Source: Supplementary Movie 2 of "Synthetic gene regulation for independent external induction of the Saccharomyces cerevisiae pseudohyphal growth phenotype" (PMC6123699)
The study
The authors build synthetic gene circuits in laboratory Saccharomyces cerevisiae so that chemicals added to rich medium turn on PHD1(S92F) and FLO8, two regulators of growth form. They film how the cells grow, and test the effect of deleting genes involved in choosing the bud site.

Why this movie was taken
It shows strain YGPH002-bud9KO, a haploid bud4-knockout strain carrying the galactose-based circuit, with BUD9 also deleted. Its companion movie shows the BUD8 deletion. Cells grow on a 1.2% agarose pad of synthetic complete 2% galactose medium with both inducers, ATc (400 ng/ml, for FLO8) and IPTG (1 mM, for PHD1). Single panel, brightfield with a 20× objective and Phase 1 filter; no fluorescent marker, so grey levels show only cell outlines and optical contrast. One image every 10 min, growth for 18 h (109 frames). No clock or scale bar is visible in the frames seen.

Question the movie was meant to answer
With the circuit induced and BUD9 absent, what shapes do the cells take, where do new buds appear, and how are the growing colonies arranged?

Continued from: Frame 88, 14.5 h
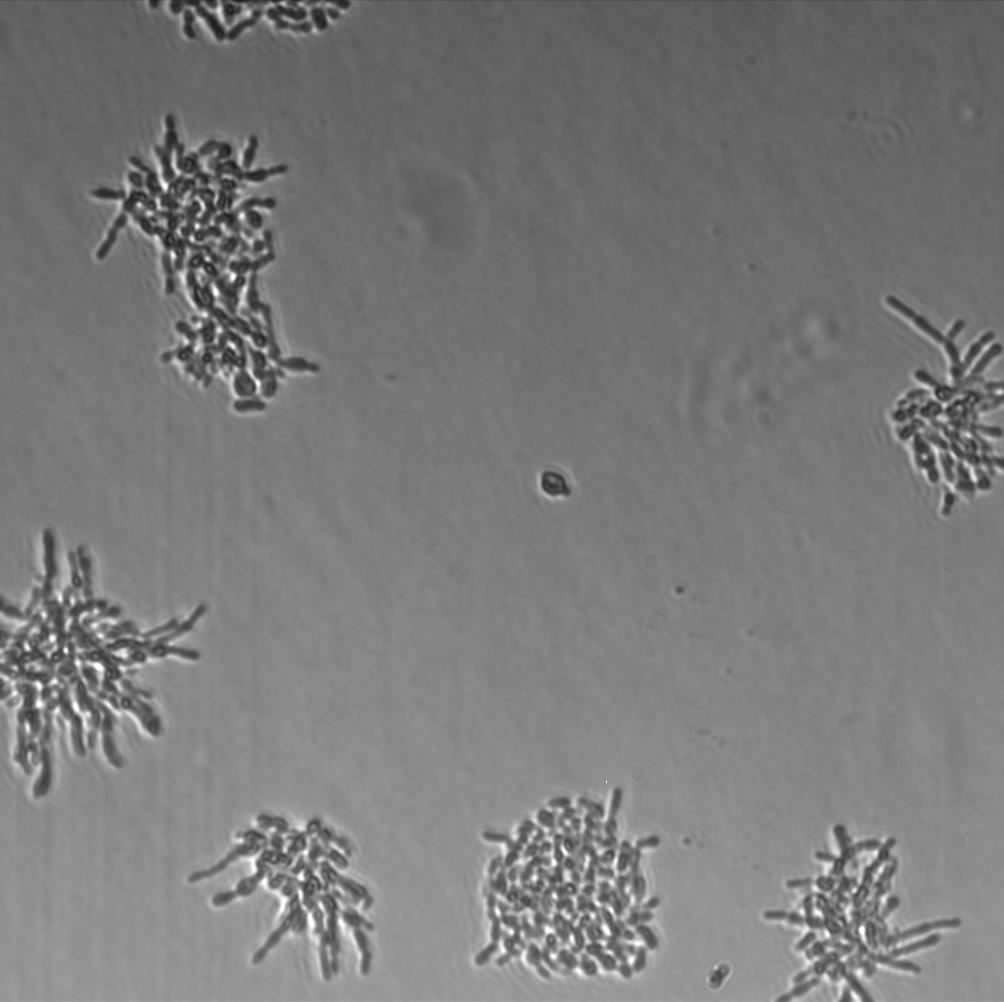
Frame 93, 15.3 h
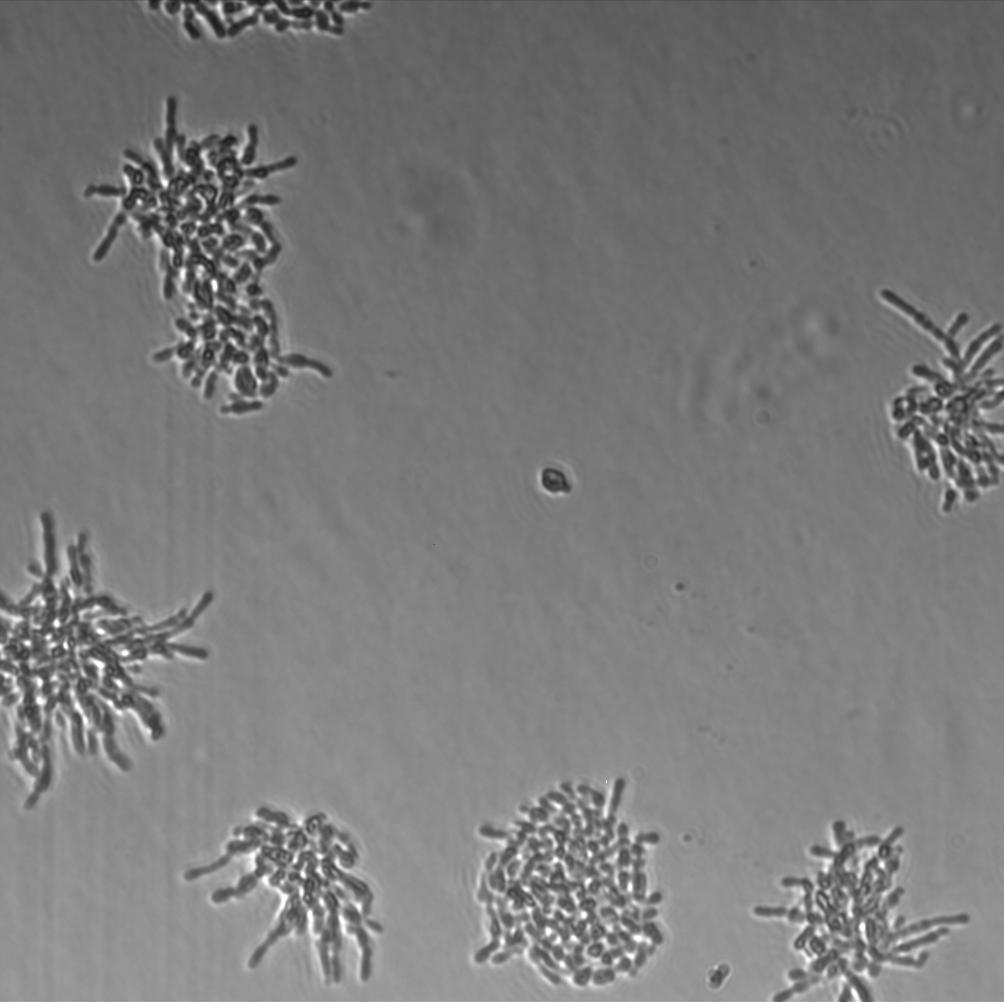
Tip cells are moving from one budding cycle to the next, each on its own schedule. In the left-edge colony, the lowest spoke had looked stalled, but its blunt end puts out a narrow bud by about 14.8 h that lengthens outward. The earlier pause was therefore probably the interval between buds, not arrest. Budding from the free end, away from the attached end, again fits Bud8 guidance without Bud9. The same colony's upper spoke also lengthens and gains a small lobe near its base, possibly an inner cell reusing a pole, though its parent is unresolved.

In the merged upper-left colonies, the top spoke extends and the lower-right arm gains a slender, slightly bent end, consistent with continued apical growth. The right-edge long arm barely advances, so its tip cell may be between growth phases. The bottom raft widens mainly with ovals and its slender edge cells change little, so a spreading late response is not evident here.

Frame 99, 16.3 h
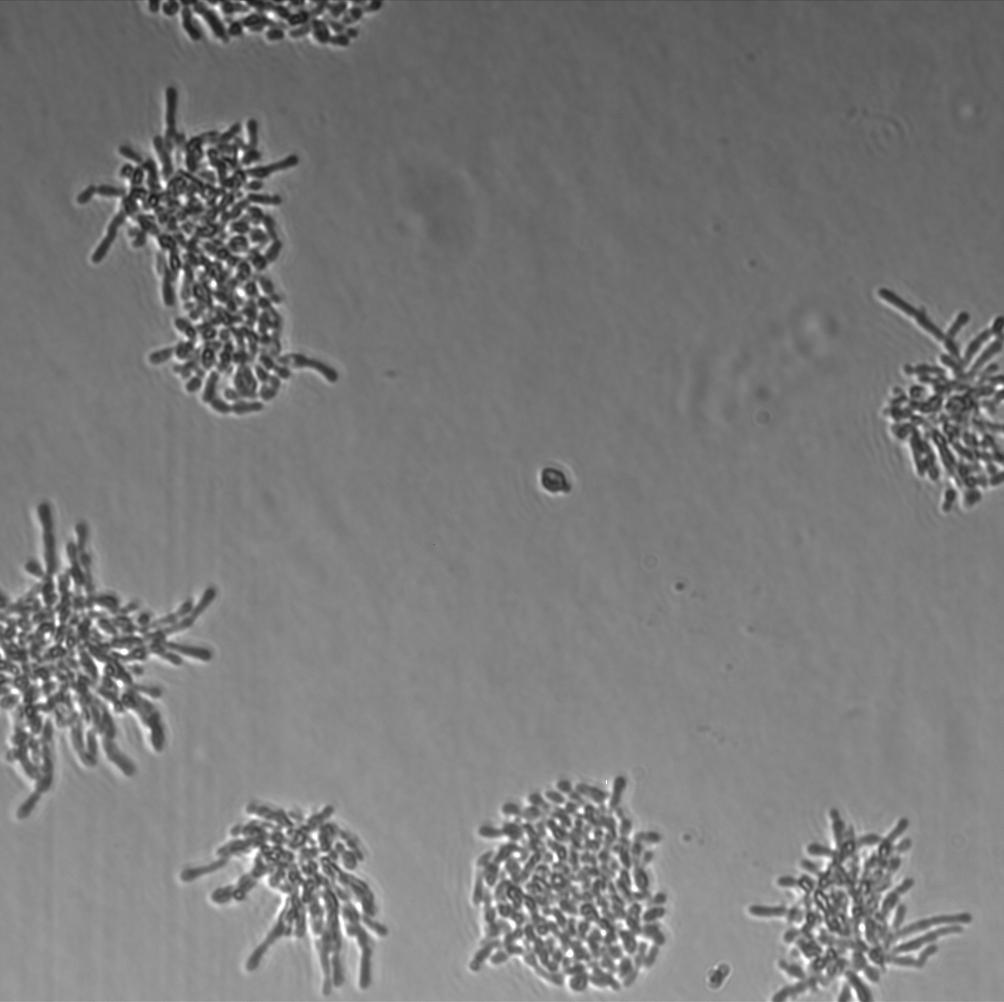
Over this hour most of the clear new buds come from cells behind the tips, so filaments fork and thicken more than they lengthen. In the left-edge colony, the leading cells advance only a fraction of a cell length, while small lobes enlarge beside the joints of the open-agar fork, one angled outward along its lower arm. Inner cells reusing a Bud8-marked distal pole would give this arrangement without Bud9, but proximal buds from the outer cells remain possible here.

In the lower-left colony, the narrow rod made by the swollen tip cell stops lengthening, and a round bud appears at the joint between them from about 15.5 h, so this arm turns from extension to budding at a joint. Elsewhere in that colony, cells at the previously rounded upper margin extend into a slender outward projection from about 15.8 h. The left-pointing arm of the merged upper-left colonies lengthens its small angled end, probably a new tip bud. The right-edge long arm again barely advances, but a slight bulge at a joint along it is probably an emerging bud, first visible at about 16.2 h.

The bottom raft adds mostly ovals, and its margin still shows no spreading filamentous response.

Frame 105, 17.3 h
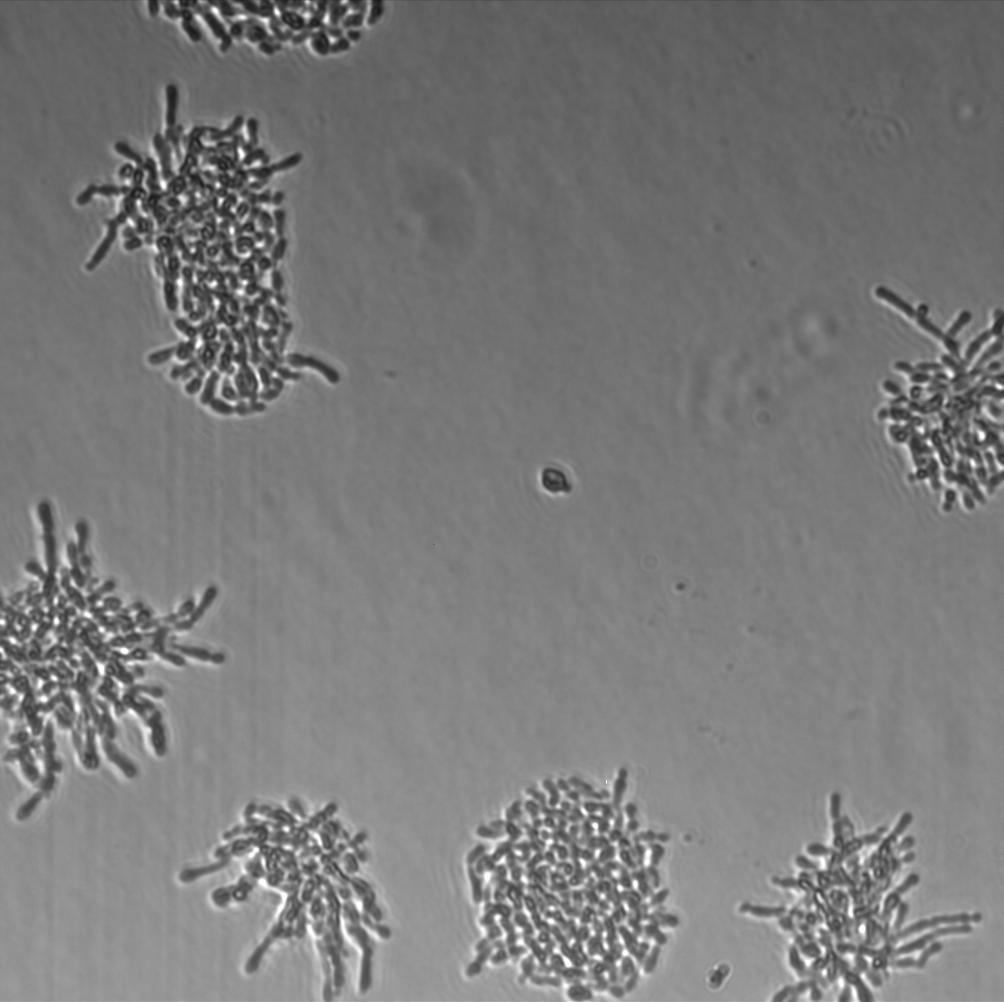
Several tip cells that had paused now bud again, while cells behind tips bud at joints, so filaments alternate between extending and branching. At the right-edge colony, the bulge on the long arm has become a distinct rounded bud at the junction of two long cells, while the arm's end barely advances. From about 17.2 h the bud runs smoothly into the inner of the two cells, and the outer cell's base is displaced from it by a visible gap. The bud therefore appears to sit on the inner cell's distal end, the pole that had already made the outer cell, as at the earlier fork.

Tip budding is clearest in the left-edge colony, where the lower arm of the open-agar fork puts out a narrow bud from its blunt end by about 17 h. In the lower-right colony, three arms gain narrow ends or lengthen outward. Repeated budding at free ends fits Bud8 guidance without Bud9.

The bottom raft broadens with mostly oval cells and only short marginal projections. Its weak response has thus persisted almost to the end, making a simple delay less likely than low circuit output or a heritable lineage difference.

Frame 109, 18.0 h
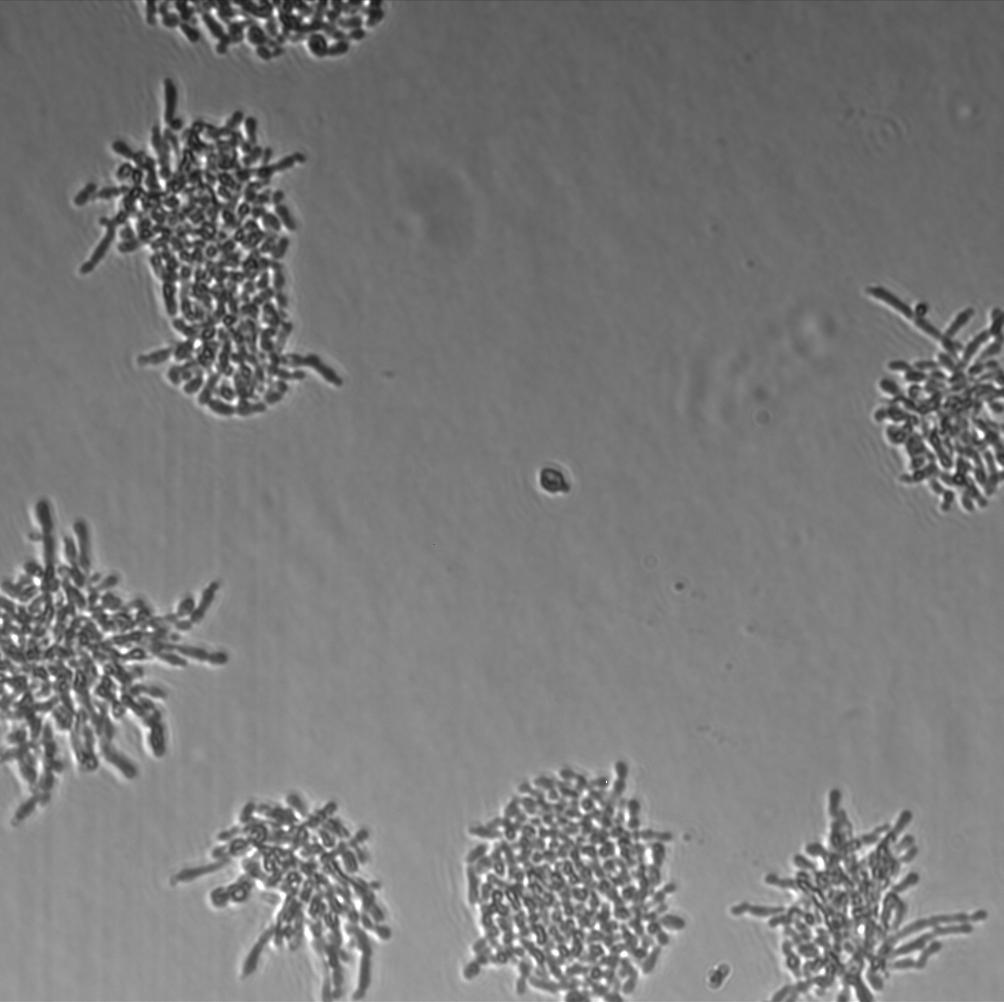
Both modes of filament growth continue to the end. Tips that had been pausing bud again: at the right-edge colony the long arm gains a narrow, tapered end, and narrow ends also lengthen on the left-pointing arms of the lower-left colony and of the lower part of the merged pair. These outward buds fit Bud8-guided distal budding without Bud9.

Side sites are active too. The right-edge joint bud is slightly larger but still round, and it stays joined to the inner cell as the outer cell begins its own tip bud, which again points to two mothers and a reused distal pole. New small lobes grow partway along the left-edge colony's upper spoke and near a joint on the merged pair's lower-left arm; for these, proximal or random sites remain possible, so strictly distal budding is not shown.

The bottom raft stays mostly oval, filling about 90% of its convex outline against 75-81% for the branched colonies. A colony entering along the upper edge also has a compact margin, though only part is in view. Losing BUD9 therefore does not prevent elongation or radial filaments here, but the response differs between colonies. In the companion BUD8-deletion movie both colonies stay compact, consistent with the filaments depending on Bud8. Bud9's own contribution cannot be judged without a BUD9-positive comparison.

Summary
Yeast bud where landmark proteins direct Cdc42. Without Bud4, haploids generally lose axial budding and use bipolar landmarks, and deleting BUD9 should leave Bud8 at the distal pole dominant. The circuit adds FLO8 and PHD1(S92F), known elsewhere to promote elongation, distal budding and adhesion. At 0 h the founders are round to oval singles, pairs and small groups. They bud into small clusters by 2.3 h, and slender cells project outward by 4.7 h. Around 5-7 h, tip growth and buds near older junctions build short radial arms. From 9.3 to 13.3 h most colonies become branched filamentous stars, with some delayed. From about 15 h tips advance unevenly, pausing and rebudding, while side cells fill in behind them until 18 h; the two upper-left colonies merge into a packed column with a few arms. One large colony, near the bottom, responds weakly throughout and stays a compact raft of mostly short ovals with a few slender marginal cells. Elongation probably reflects prolonged apical growth, but Cdc42, Bud8 and circuit output were not imaged.

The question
Largely answered. Many cells elongate and most colonies form branched radial arms by 13.3 h, while one remains a raft of ovals through 18.0 h. Bud position is clear where cells can be followed. A daughter in the lower-left group buds opposite her birth end (3.2 h), the isolated founder buds again at the pole of her first daughter (3.3 h), and many free ends bud. Forks form when a joint bud and the outer cell's tip bud grow together (lower-right arm near 8 h, right-edge arm near 13 h). Since a yeast normally carries one bud at a time, the joint bud is most likely the inner cell reusing its distal pole. Together these match the unipolar, distal budding of pseudohyphae in other work [PMC4671653]. Other side buds have no clear parent, so exclusive distal budding is not shown. The companion BUD8-deletion movie gives compact colonies without long filaments (one measured at about 92% of its convex outline, against 75-81% for branched colonies here), which fits a need for Bud8, though it holds only two colonies. Without BUD9-positive or uninduced controls, BUD9's own effect cannot be isolated.

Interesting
First, the raft stays mostly oval for 18 h despite nearby open agar, although it gains area about as fast as its filamentous neighbours (roughly 16- to 20-fold from 1.2 h to 18 h), so slow growth does not explain it. In compactness it resembles the BUD8-deletion colonies. Low circuit output, a heritable difference or easier cell separation could be the cause. Track fluorescently tagged regulators, then recover and regrow raft cells under induction.

Second, several tips pause and then bud again while neighbouring tips grow, and after 15 h many of the clear new buds lie behind them. Mothers may keep cycling as tips wait between buds. Area growth also slows after about 15 h in the raft as well as in the filaments, so shared depletion or crowding may contribute. I am moderately sure of the pauses, less so of the shift. Image septin and nuclear markers with faster frames and refreshed medium.

Third, two late joint buds (lower-left arm from 15.5 h, right-edge arm from 16.2 h) stay round, whereas the earlier right-edge joint bud became a slender branch. Apical growth may weaken late at side sites, or these buds may point out of the focal plane and be seen end-on, as their ring-like contrast suggests. Confidence is low. Take focal stacks with a polarity reporter and calcofluor.

